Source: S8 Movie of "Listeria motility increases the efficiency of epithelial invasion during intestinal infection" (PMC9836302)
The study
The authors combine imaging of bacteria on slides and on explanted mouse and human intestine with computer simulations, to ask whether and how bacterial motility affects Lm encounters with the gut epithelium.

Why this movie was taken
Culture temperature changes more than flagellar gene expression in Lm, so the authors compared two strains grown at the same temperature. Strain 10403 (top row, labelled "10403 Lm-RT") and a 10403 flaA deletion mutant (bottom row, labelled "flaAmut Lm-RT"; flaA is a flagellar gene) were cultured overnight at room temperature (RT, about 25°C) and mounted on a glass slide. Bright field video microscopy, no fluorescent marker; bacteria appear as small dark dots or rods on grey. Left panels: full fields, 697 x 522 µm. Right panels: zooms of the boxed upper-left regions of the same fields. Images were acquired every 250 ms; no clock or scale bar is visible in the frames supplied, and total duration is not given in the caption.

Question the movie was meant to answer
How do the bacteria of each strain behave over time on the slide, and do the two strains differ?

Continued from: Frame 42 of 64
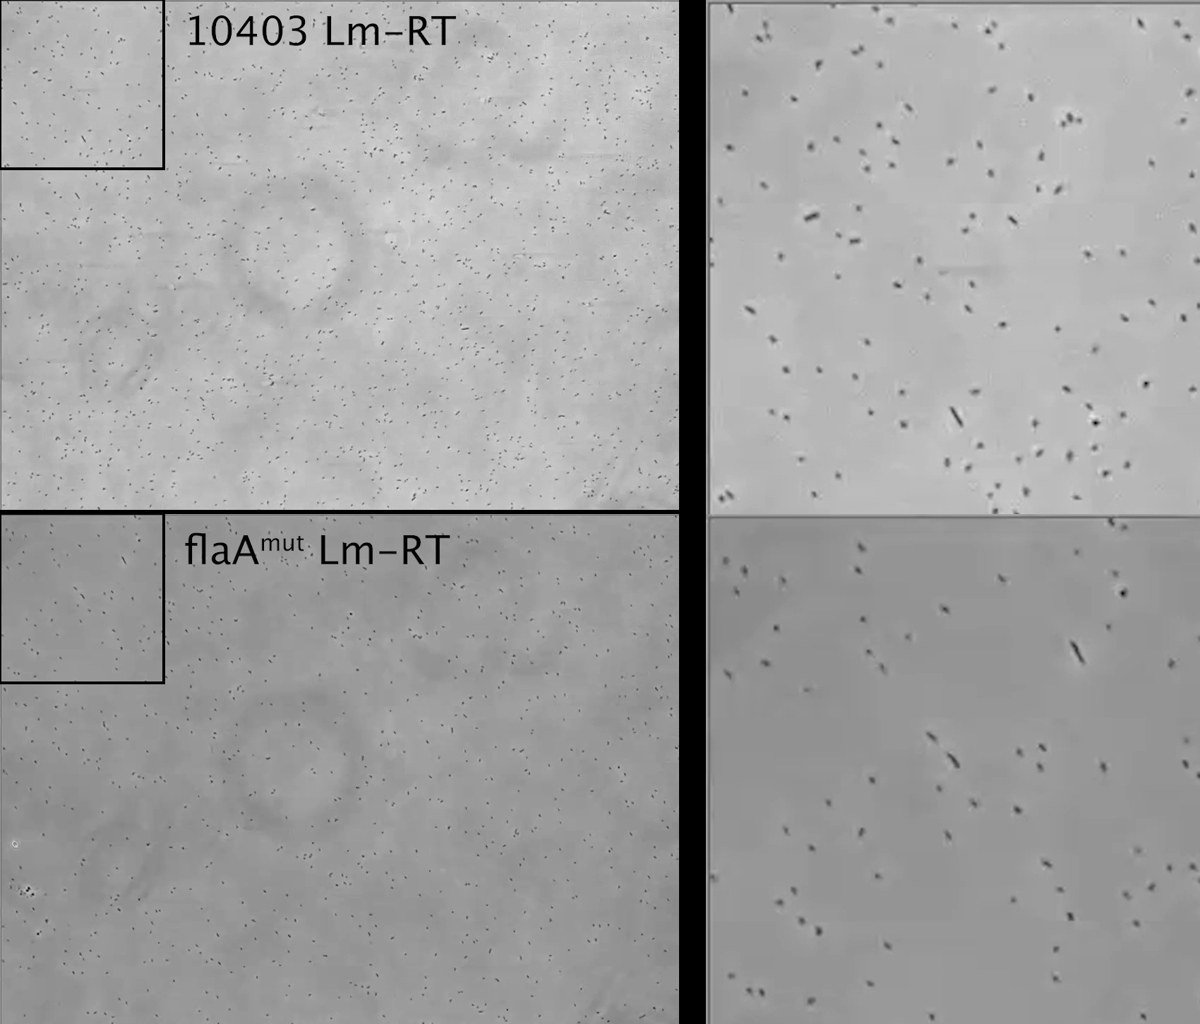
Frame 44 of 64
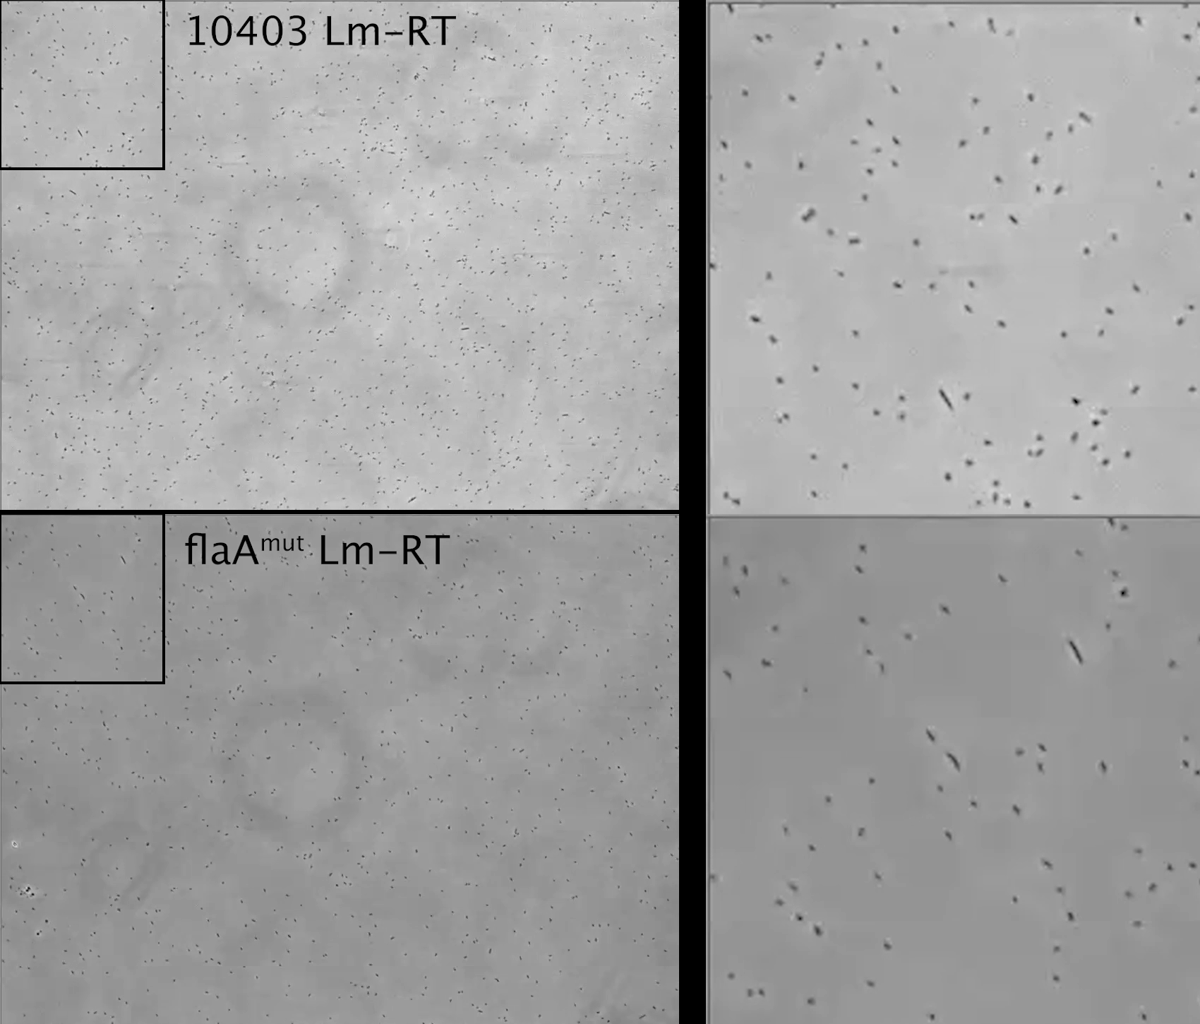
The 10403 swimmers separate after encounters, so proximity does not become adhesion. The tight trio of short rods near the upper edge of the zoom, probably part of the cluster I left unresolved, spreads into a line as one member moves about 7 µm away in two steps. Elsewhere a short rod skims past a stationary neighbour at roughly 3–4 µm per step while the neighbour holds still, so a fixed cell does not capture a passing one.

The long rod advances 7 µm along its axis, near 14 µm/s at 250 ms intervals, with its motors still driving. The elongated cell on the left hardly travels while its axis swings and its body bends in the middle. It keeps its length of about 6 µm, so it is probably two joined cells folding at their septum as their flagella push in different directions. The isolated tilted rod remains fixed. These images replay frames 9–11, so they add no new events.

The flaA mutants keep their places to within about 1 µm, the few movers sharing one direction.

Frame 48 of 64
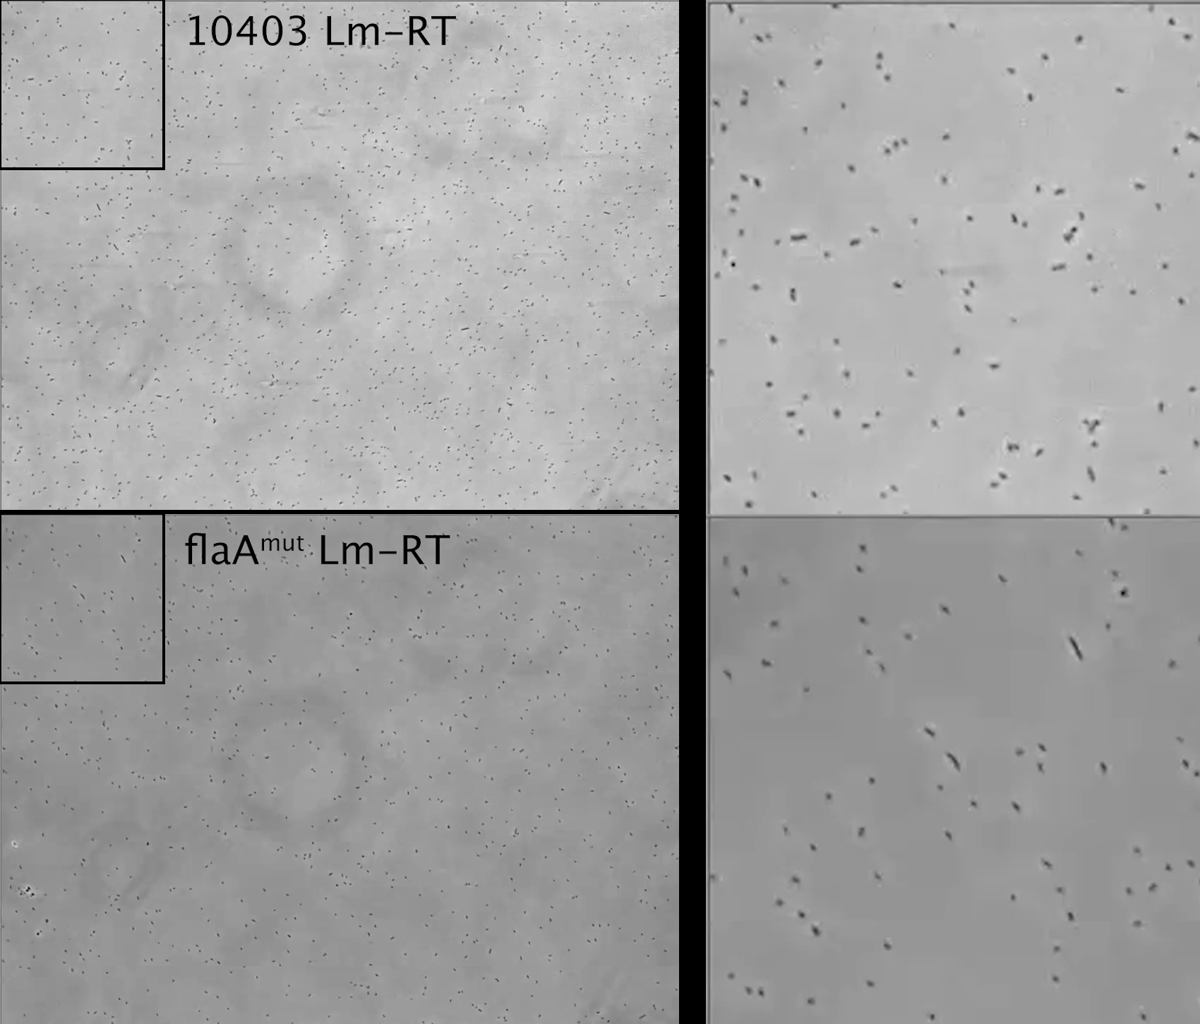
The 10403 cells keep swimming through a stretch already seen in frames 11–15. The elongated cell on the left stays one body of about 6 µm: it shifts 3 µm across its axis, then swings by nearly 80° in one step and ends almost level, as if two joined cells had stopped pushing against each other. A short rod swims toward it from above at about 3 µm per step without touching it, so collision does not start the turn. The long rod runs another 10 µm or so along its axis, near 14 µm/s if frames are 250 ms apart.

In the last step the long rod vanishes and every swimmer takes the position it had at frame 15, so the clip has restarted and the step carries no speed. The isolated tilted rod and several neighbours are in the same places on both sides of the restart, which fits attachment.

The flaA row does not restart here. A few mutants shift 1–3 µm, mostly in the common drift direction, and most do not move at all.

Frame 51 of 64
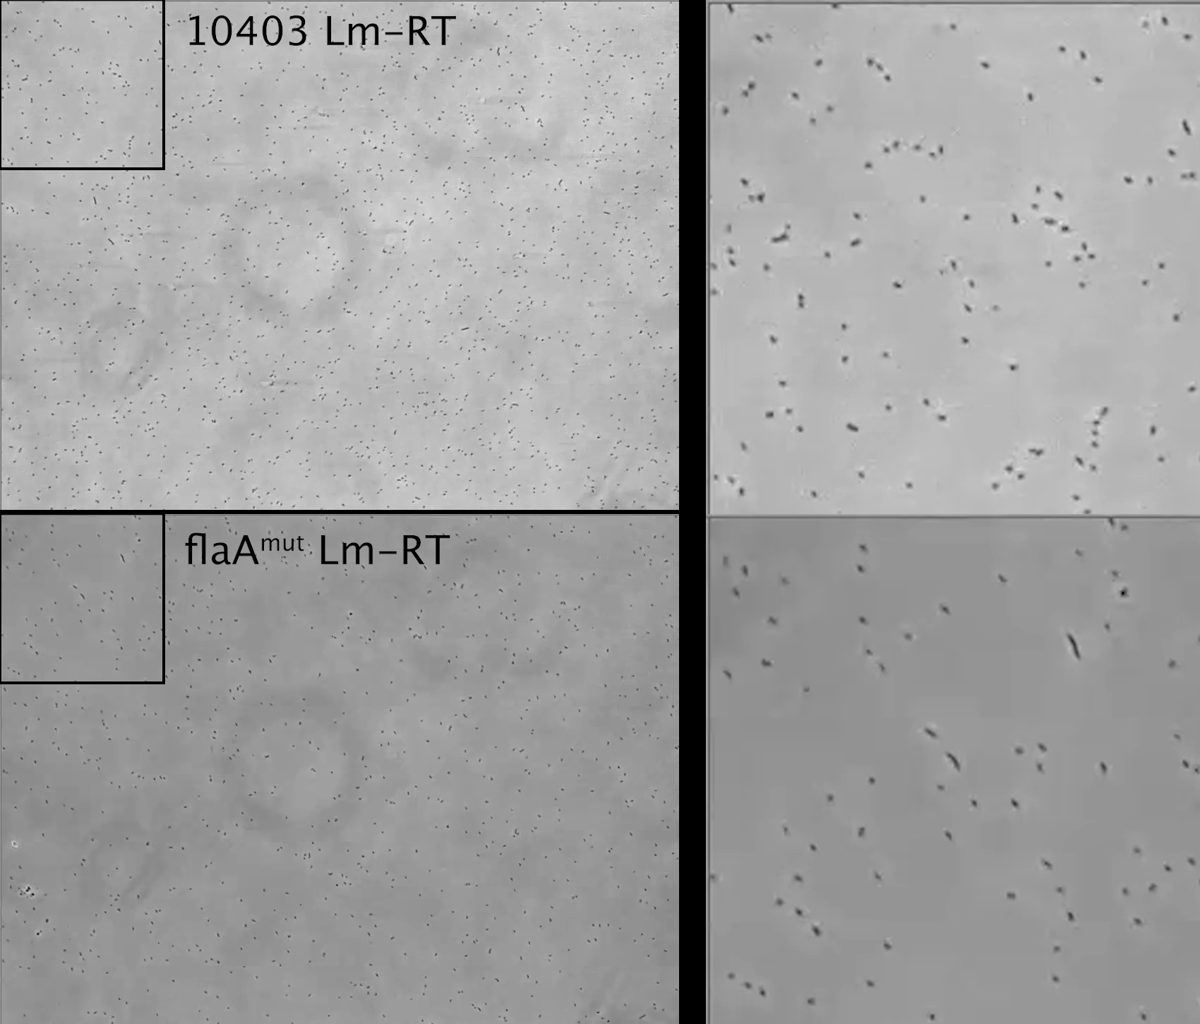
The 10403 cells' propulsion makes and breaks contacts, in a replay of frames 15–19. Two short rods, travelling about 4–7 µm from opposite sides, meet near the lower left of the zoom, as no shared current could make them do. Meanwhile the elongated dark body at upper right resolves into two short rods, and a tight knot at lower right first compacts, then opens into a loose row. Neither group had stuck together. Swimming brings cells together but, in this movie, produces no visible lasting adhesion between them.

The elongated cell on the left advances about 6 µm along its nearly level axis, near 8 µm/s if frames are 250 ms apart. It then lies against a shorter rod, which may be slowing or tilting it. Several neighbours stay exactly in place, probably attached or inactive.

The flaA mutants keep the same neighbours. Most are still, and the movers, including the long rod, creep 1–2 µm in one shared direction. Without flagellin, passive motion produces no new contacts here.

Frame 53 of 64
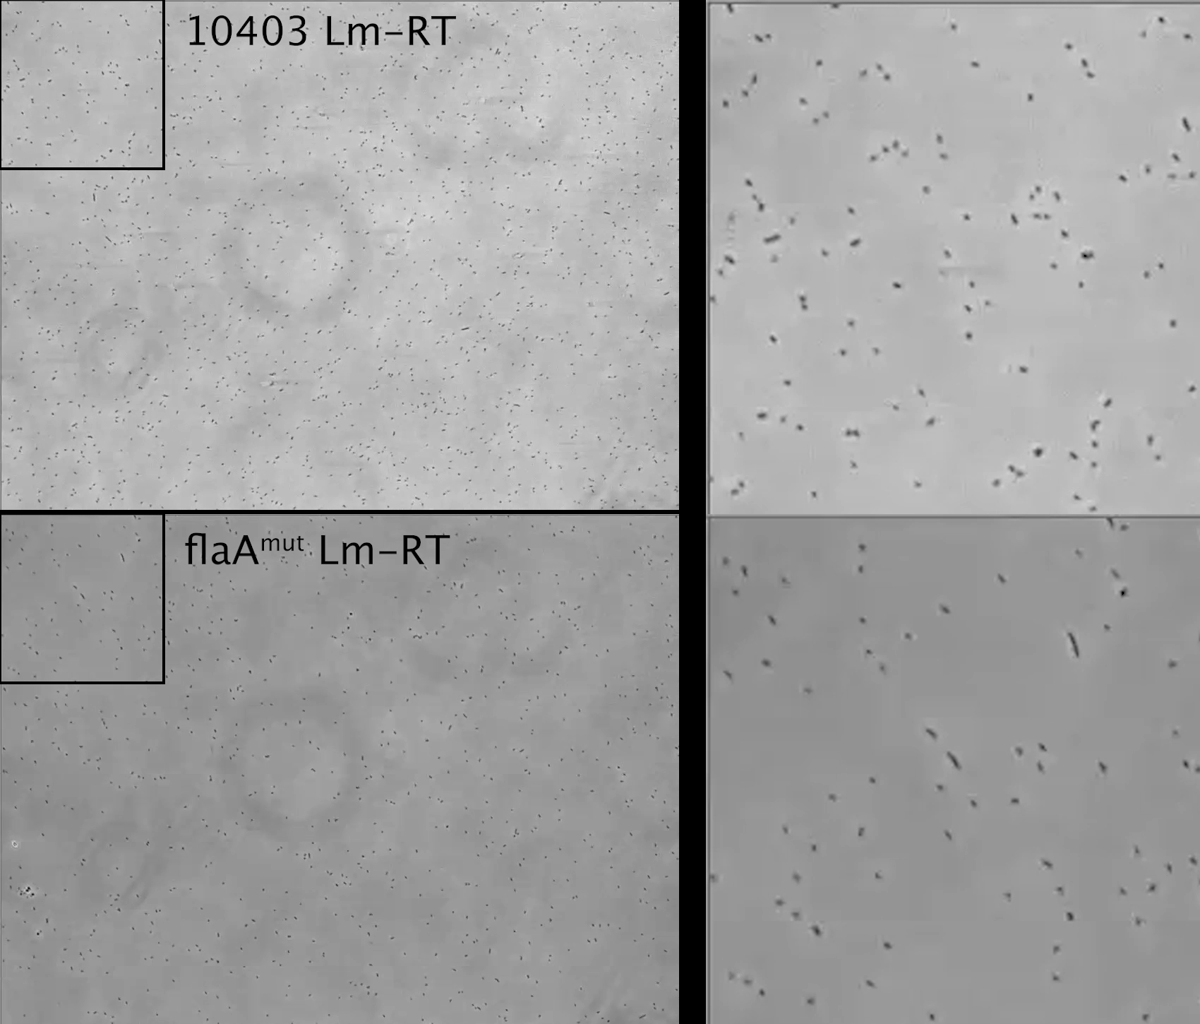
The 10403 swimmers show that contact between cells is brief and reversible. The shorter rod that lay against the elongated cell on the left has pulled clear by several micrometres, while the elongated cell continues its run by about 3 µm in the opposite direction, so neither held the other. The rods that met near the lower left still touch, but now as two distinct bodies. At upper right an elongated body splits into two short rods, while two of its neighbours converge into one dark spot, probably overlapping cells.

All this happens in one step, because the preceding image is a repeat, and it replays the step from frame 19 to 20. In that step two short rods well apart each cover about 3.5 µm in opposite directions, near 14 µm/s if it spans 250 ms, matching the earlier run speeds. Several tilted rods stay fixed among them.

The flaA mutants shift by about 1 µm at most. Their long rod creeps half a micrometre with the drift, its slow turn continuing.

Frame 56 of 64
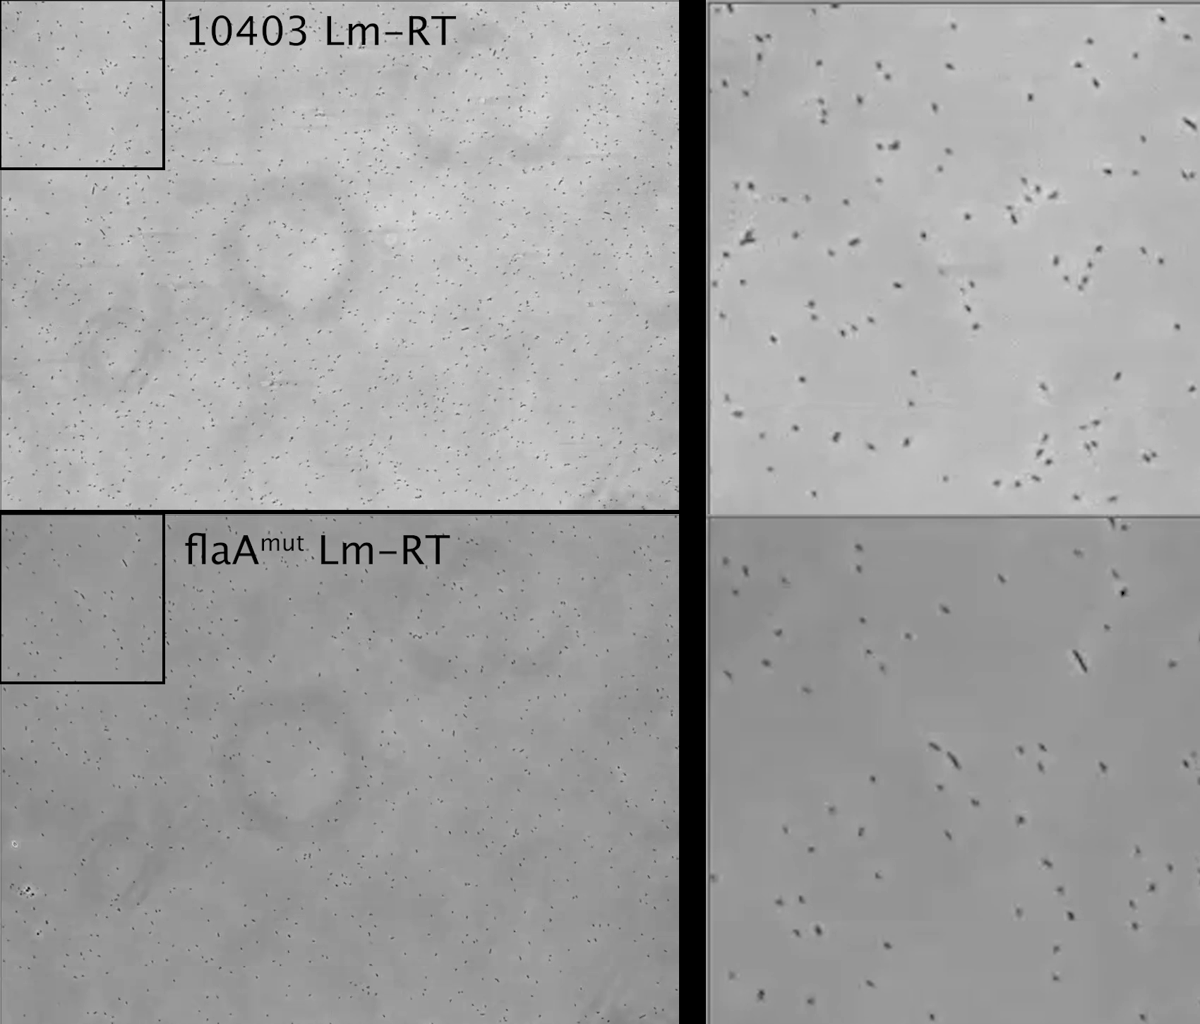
The 10403 cells keep swimming, meeting and parting, as they did in frames 20–23. The elongated cell on the left slides about 8 µm along its nearly level axis, near 11 µm/s if frames are 250 ms apart, while a shorter rod approaches from a different direction until the two touch. Two dark spots elsewhere resolve into separate rods, confirming overlap rather than fusion or firm adhesion. A long rod at the right edge turns with little travel.

The flaA mutants creep for two steps. In the last, the drifting cells, including the long rod, leap about 3–8 µm together, against their drift, while neighbours hold still. They land where they were at frame 25, so the mutant clip has restarted. Its cycle is 31 frames, two shorter than the 10403 cycle. The leap undoes a slow drift: between restarts 11 of about 67 tracked mutants move 4–10 µm in one direction, about 0.6–1.5 µm/s, the long rod about 6 µm, while most move less than 1 µm. Such shared motion is passive, not propelled.

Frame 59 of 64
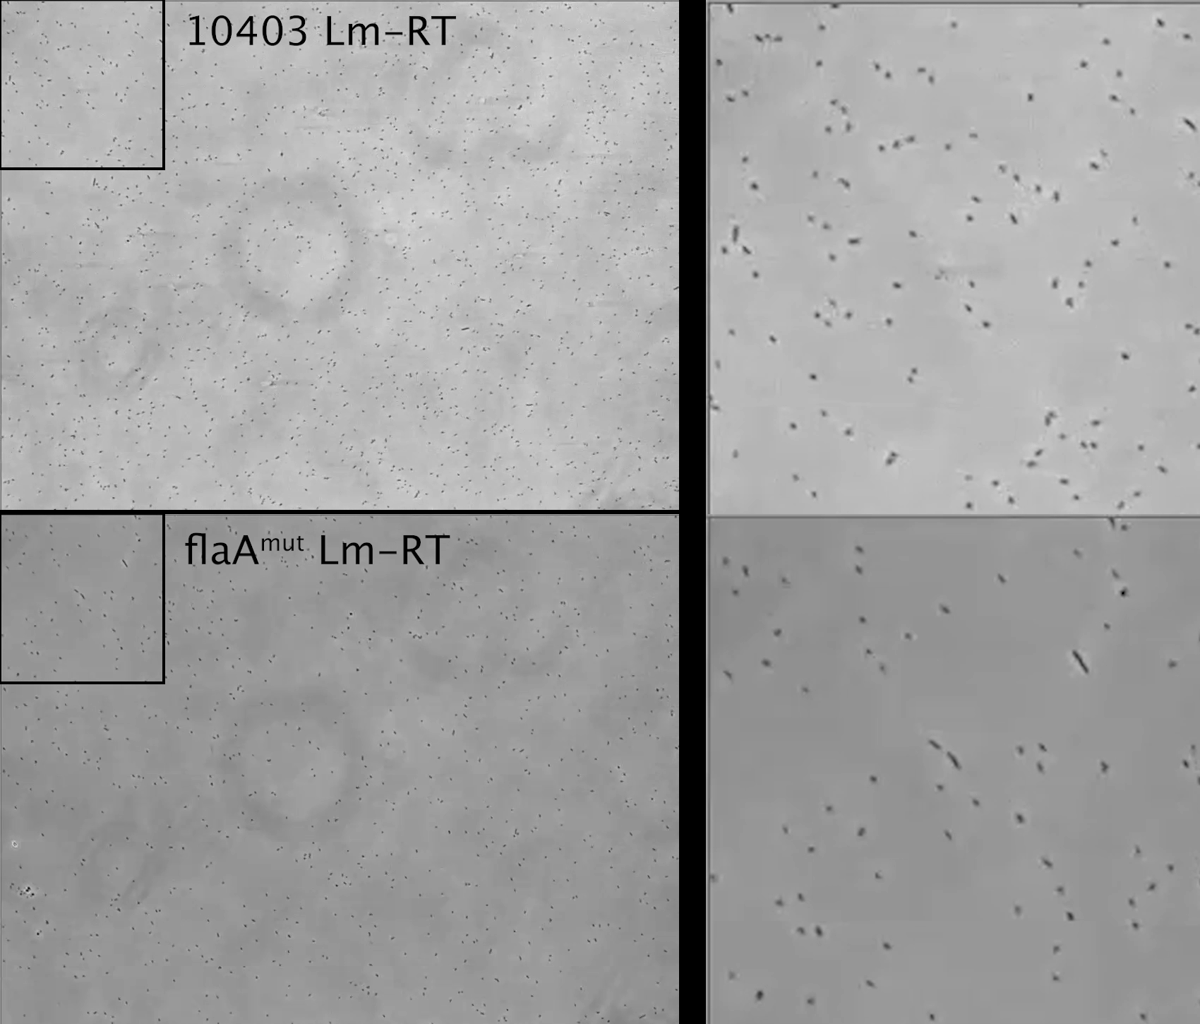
The 10403 cells alternate thrust and turning in the replay of frames 23–26. The elongated cell on the left again forms an L with a shorter rod, then swings from nearly level to almost upright as they separate, its centre moving only about 4–5 µm. Two short rods lower in the zoom again close a gap of roughly 12 µm from opposite sides at about 2–3 µm per step until they overlap. Both events match those seen 33 frames earlier, cell for cell, so they are the same contacts and turns and add no independent evidence. They do show that these movements are in the recording itself, not produced by compression, since each showing was encoded separately.

The flaA mutants mostly stay put; a few shift about 1–2 µm in the drift direction, again without runs. The drift of these unattached cells averages just under 1 µm/s, about a tenth of typical swimming speed.

